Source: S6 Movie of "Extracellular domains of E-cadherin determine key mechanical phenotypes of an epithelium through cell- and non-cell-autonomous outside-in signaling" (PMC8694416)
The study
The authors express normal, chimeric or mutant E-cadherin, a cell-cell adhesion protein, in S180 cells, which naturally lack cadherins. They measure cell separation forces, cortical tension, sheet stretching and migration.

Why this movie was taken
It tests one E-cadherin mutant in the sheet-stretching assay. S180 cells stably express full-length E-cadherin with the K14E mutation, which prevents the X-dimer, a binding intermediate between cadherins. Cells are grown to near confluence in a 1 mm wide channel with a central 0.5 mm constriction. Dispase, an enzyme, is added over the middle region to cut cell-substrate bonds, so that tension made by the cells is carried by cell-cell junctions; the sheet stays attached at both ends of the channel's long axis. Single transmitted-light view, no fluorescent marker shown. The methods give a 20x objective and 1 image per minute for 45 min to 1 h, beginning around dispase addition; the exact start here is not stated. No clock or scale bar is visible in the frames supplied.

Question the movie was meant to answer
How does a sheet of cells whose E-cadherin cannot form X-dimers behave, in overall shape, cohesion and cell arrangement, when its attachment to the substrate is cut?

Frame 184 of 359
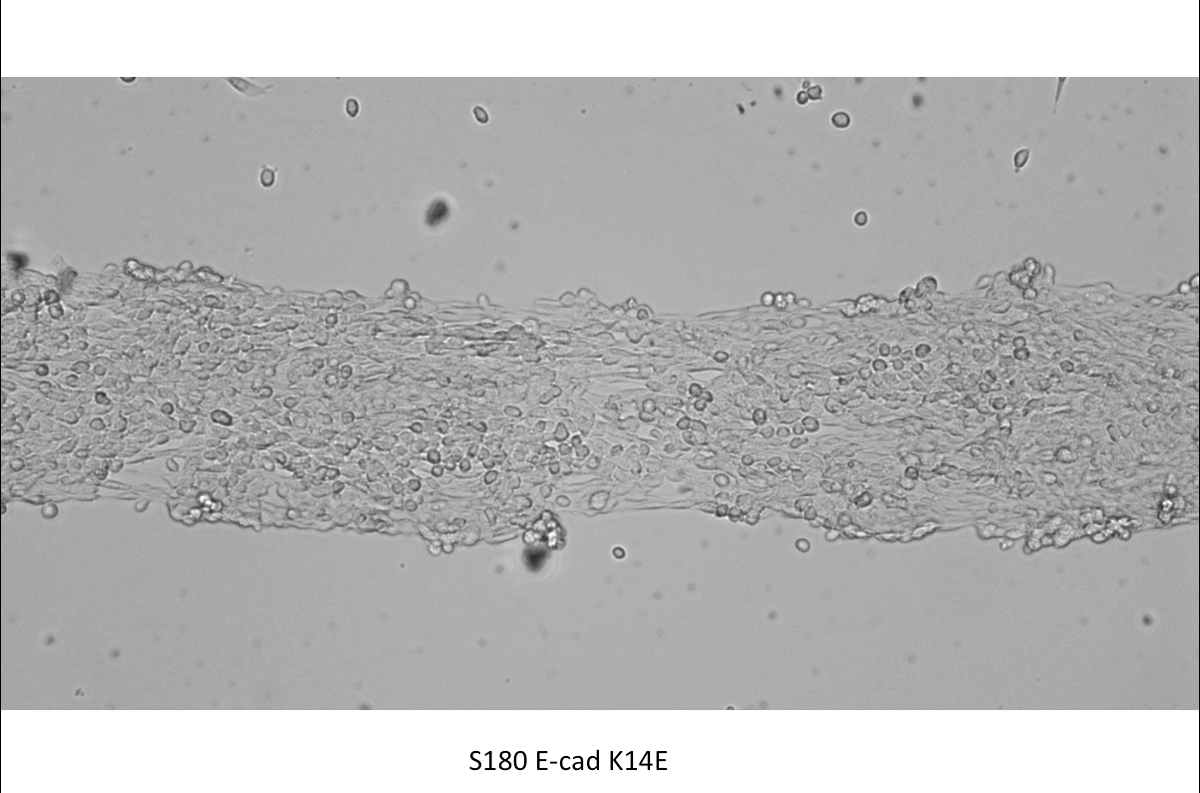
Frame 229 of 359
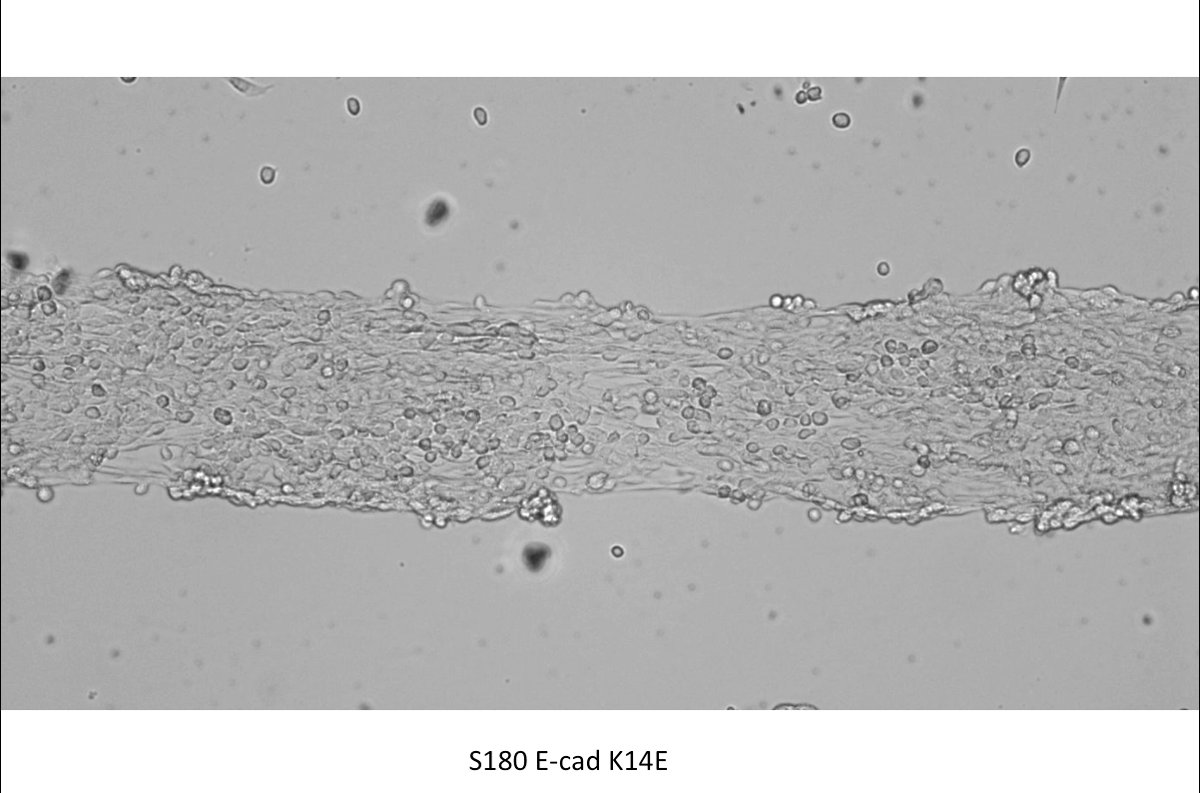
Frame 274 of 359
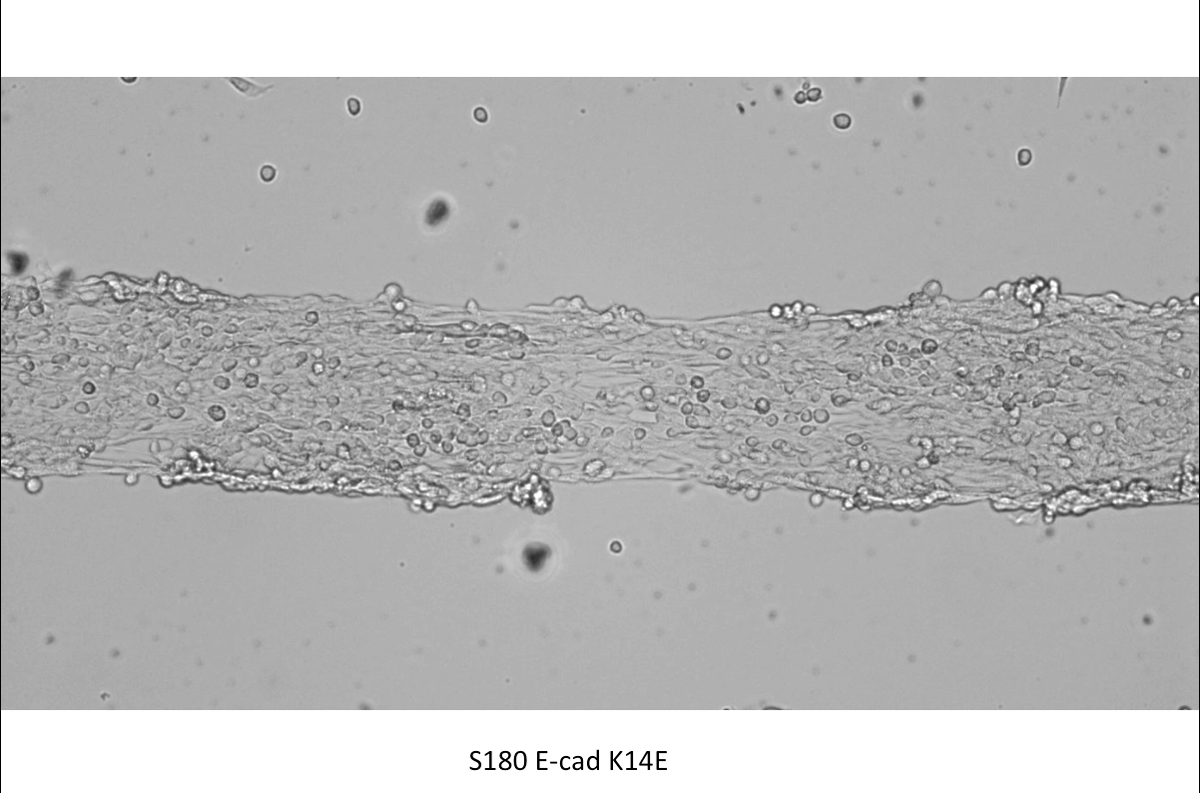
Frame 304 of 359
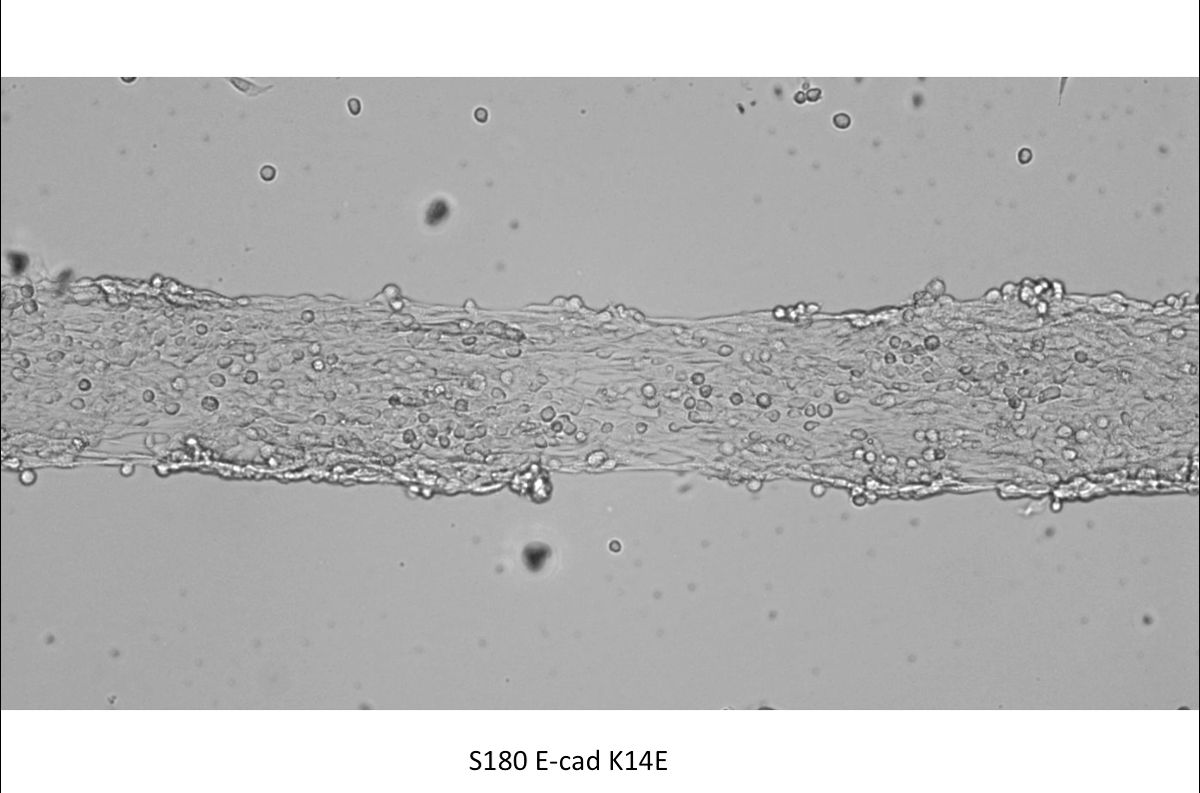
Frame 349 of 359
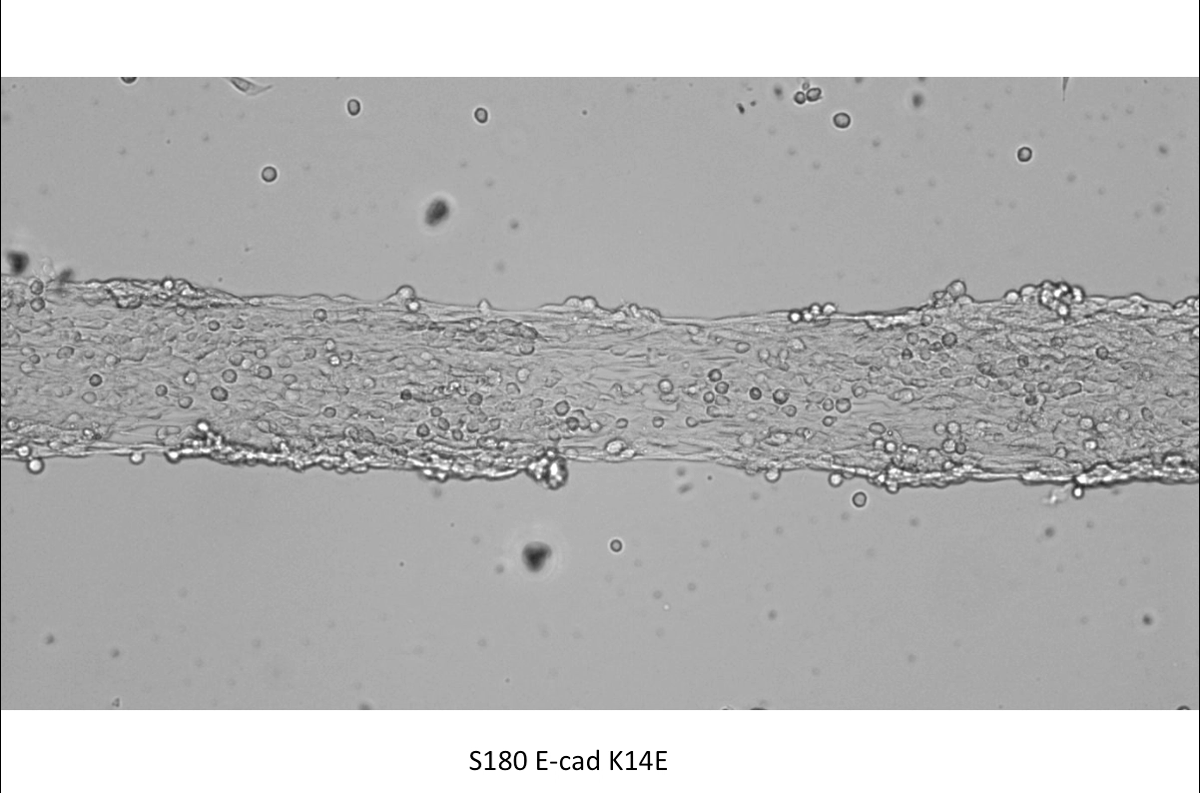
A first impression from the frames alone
A round cell later left behind was already stationary inside the sheet outline, as if the sheet were sliding over it. In the notes, a round cell stays fixed as the margin leaves it late in the movie. Tracing it back by eye through the close-ups, a dark round cell holds nearly the same place from about frames 181-184, well inside the sheet outline, until it stands alone outside at frames 321-352. Over the same period neighbouring cells and the margin move inward past it. If this is one cell, it did not lose its junctions at the margin at the end. It was already uncoupled from the layer and probably held to the substrate beneath it. That makes two cell populations under one outline: a cohesive suspended layer and substrate-held cells it slides over. It also means cells left behind are a poor measure of K14E junction failure at the edge. Another cell near the neck is exposed in a similar way around frames 171-184. Identity through the crowded overlap is uncertain.

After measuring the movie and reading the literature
A released cell sheet slides past one stationary cell
After an enzyme cut a cell sheet's grip on the glass, one round cell inside the sheet's outline stayed put while the sheet slid past and exposed it, so that cell was not torn off at the edge when it appeared there.

What cannot be tested comes first: a single bright-field view has no depth, junction, integrin or viability signal, so why a cell uncouples is open.

When dispase frees this K14E sheet, it narrows as a coherent layer. The first reader suspected that a round cell, later alone outside the lower margin, had already stood still inside the outline. For that one cell the pixels agree. There are only about 25 distinct pictures, but substrate marks are fixed within 0.4 px from frame 160. Searched with its final image, the cell stays within 5 px in 11 of 11 pictures from 190 to 340, as do two isolated cells on the glass; 0 of 45 dark round cells in the sheet do. Adjacent patches move 51-59 px. Margin cells pass over it at 265-295 and the same ring emerges. Against this, ordinary tracking hops to the margin in the crowded crossing, correlations are weak at 175 and 280, and the cell cannot be followed securely before 160.

The neck cell is related but different. It rounds up among neighbours that are themselves nearly still, then the sheet jumps about 26 px and leaves it. It looks like an in-plane cell dropped at release. One further cell lagged and later moved. Another, already outside, approached the sheet and then moved with its edge. So a second, substrate-held population is not supported by the count.

In the 77EEE sheet (S3 Movie), 5 of 7 cells left after the snap match cells within about 6 px inside the outline just before; the other two matches are poor. The sheet around them had moved only 0-2 px centrally, so this shows cells left at rupture, not sliding. EE7EE has stationary cells in holes, not traced, and the E-cad row starts after most narrowing. No comparison between mutants is possible.

The best reading is that one cell was uncoupled before the edge reached it, probably beneath the sheet. Substrate bonds, early junction loss and a dead cell resting on the glass all remain possible. Early junction loss would mean that left-behind cells still report K14E junction failure, only at another time.

The paper does not mention this and Fig 5 has no K14E panel. The nearest opened paper, PMC8878461, treats other pitfalls of dispase assays. What is new is a small caution from one cell.

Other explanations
1. Different cells occupy the place in turn (about 0.08). For: weak correlations at 175 and 280-295, few pictures. Against: constant within 1 px over 235-355 and 0 of 45 other cells mimic it.
2. It moved with the sheet and was shed at the margin (under 0.05). Against: neighbours moved 51-59 px.
3. Dirt (under 0.03). Against: known dirt is out of focus; this object rounds up and shifts about 6 px early.
4. It sits on top of the sheet (about 0.05). Against: it would be carried; margin cells overlie it.
Versions of the best explanation that the movie cannot separate:
5. A dead or never-joined round cell resting passively under the sheet (about 0.4).
6. Its junctions failed early, when the sheet lifted (about 0.4); the neck cell favours this. Then left-behind cells still report K14E junction failure, only earlier.
7. Living substrate bonds held it, as the first reader proposed (about 0.2).

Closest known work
Nearest opened: PMC8878461, pitfalls of the dispase dissociation assay in keratinocytes. Same: dispase release and caution over what the pieces mean. Differs: it concerns cell type, density and counting; nothing on single cells staying on the dish under a moving sheet in the passages read.
PMC3599259 (opened): dispase-lifted keratinocyte sheets contract; no left-behind cells in the passages read.
PMC11525174 (opened): rupture of suspended MDCK monolayers at junctions, often from the free edge; the substrate is digested, so no sliding past adherent cells.
PMC8694416 (source, opened): same movie, not reported.
PMC12996985 (abstract opening only): vertical overlays are hard to identify by bright-field.
Left as new: one tracked cell passed over by a released sheet. Seven searches found no such report; they match titles and abstracts only.

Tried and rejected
Stage drift: rejected from frame 160; earlier drift estimates are invalid because the sheet covers the marks. Repeated frames: real, allowed for. Frame-to-frame tracking of A: hops at 250-265, replaced by a fixed-template test with random-place null and cell controls. Tracing A before 160: not secure. (725,352) in the median picture: follows slow surroundings. A large stationary population: looked for, not found. 77EEE as a repeat of sliding: rejected, since central patches moved 0-2 px before the snap. 777EE: never lifts coherently.

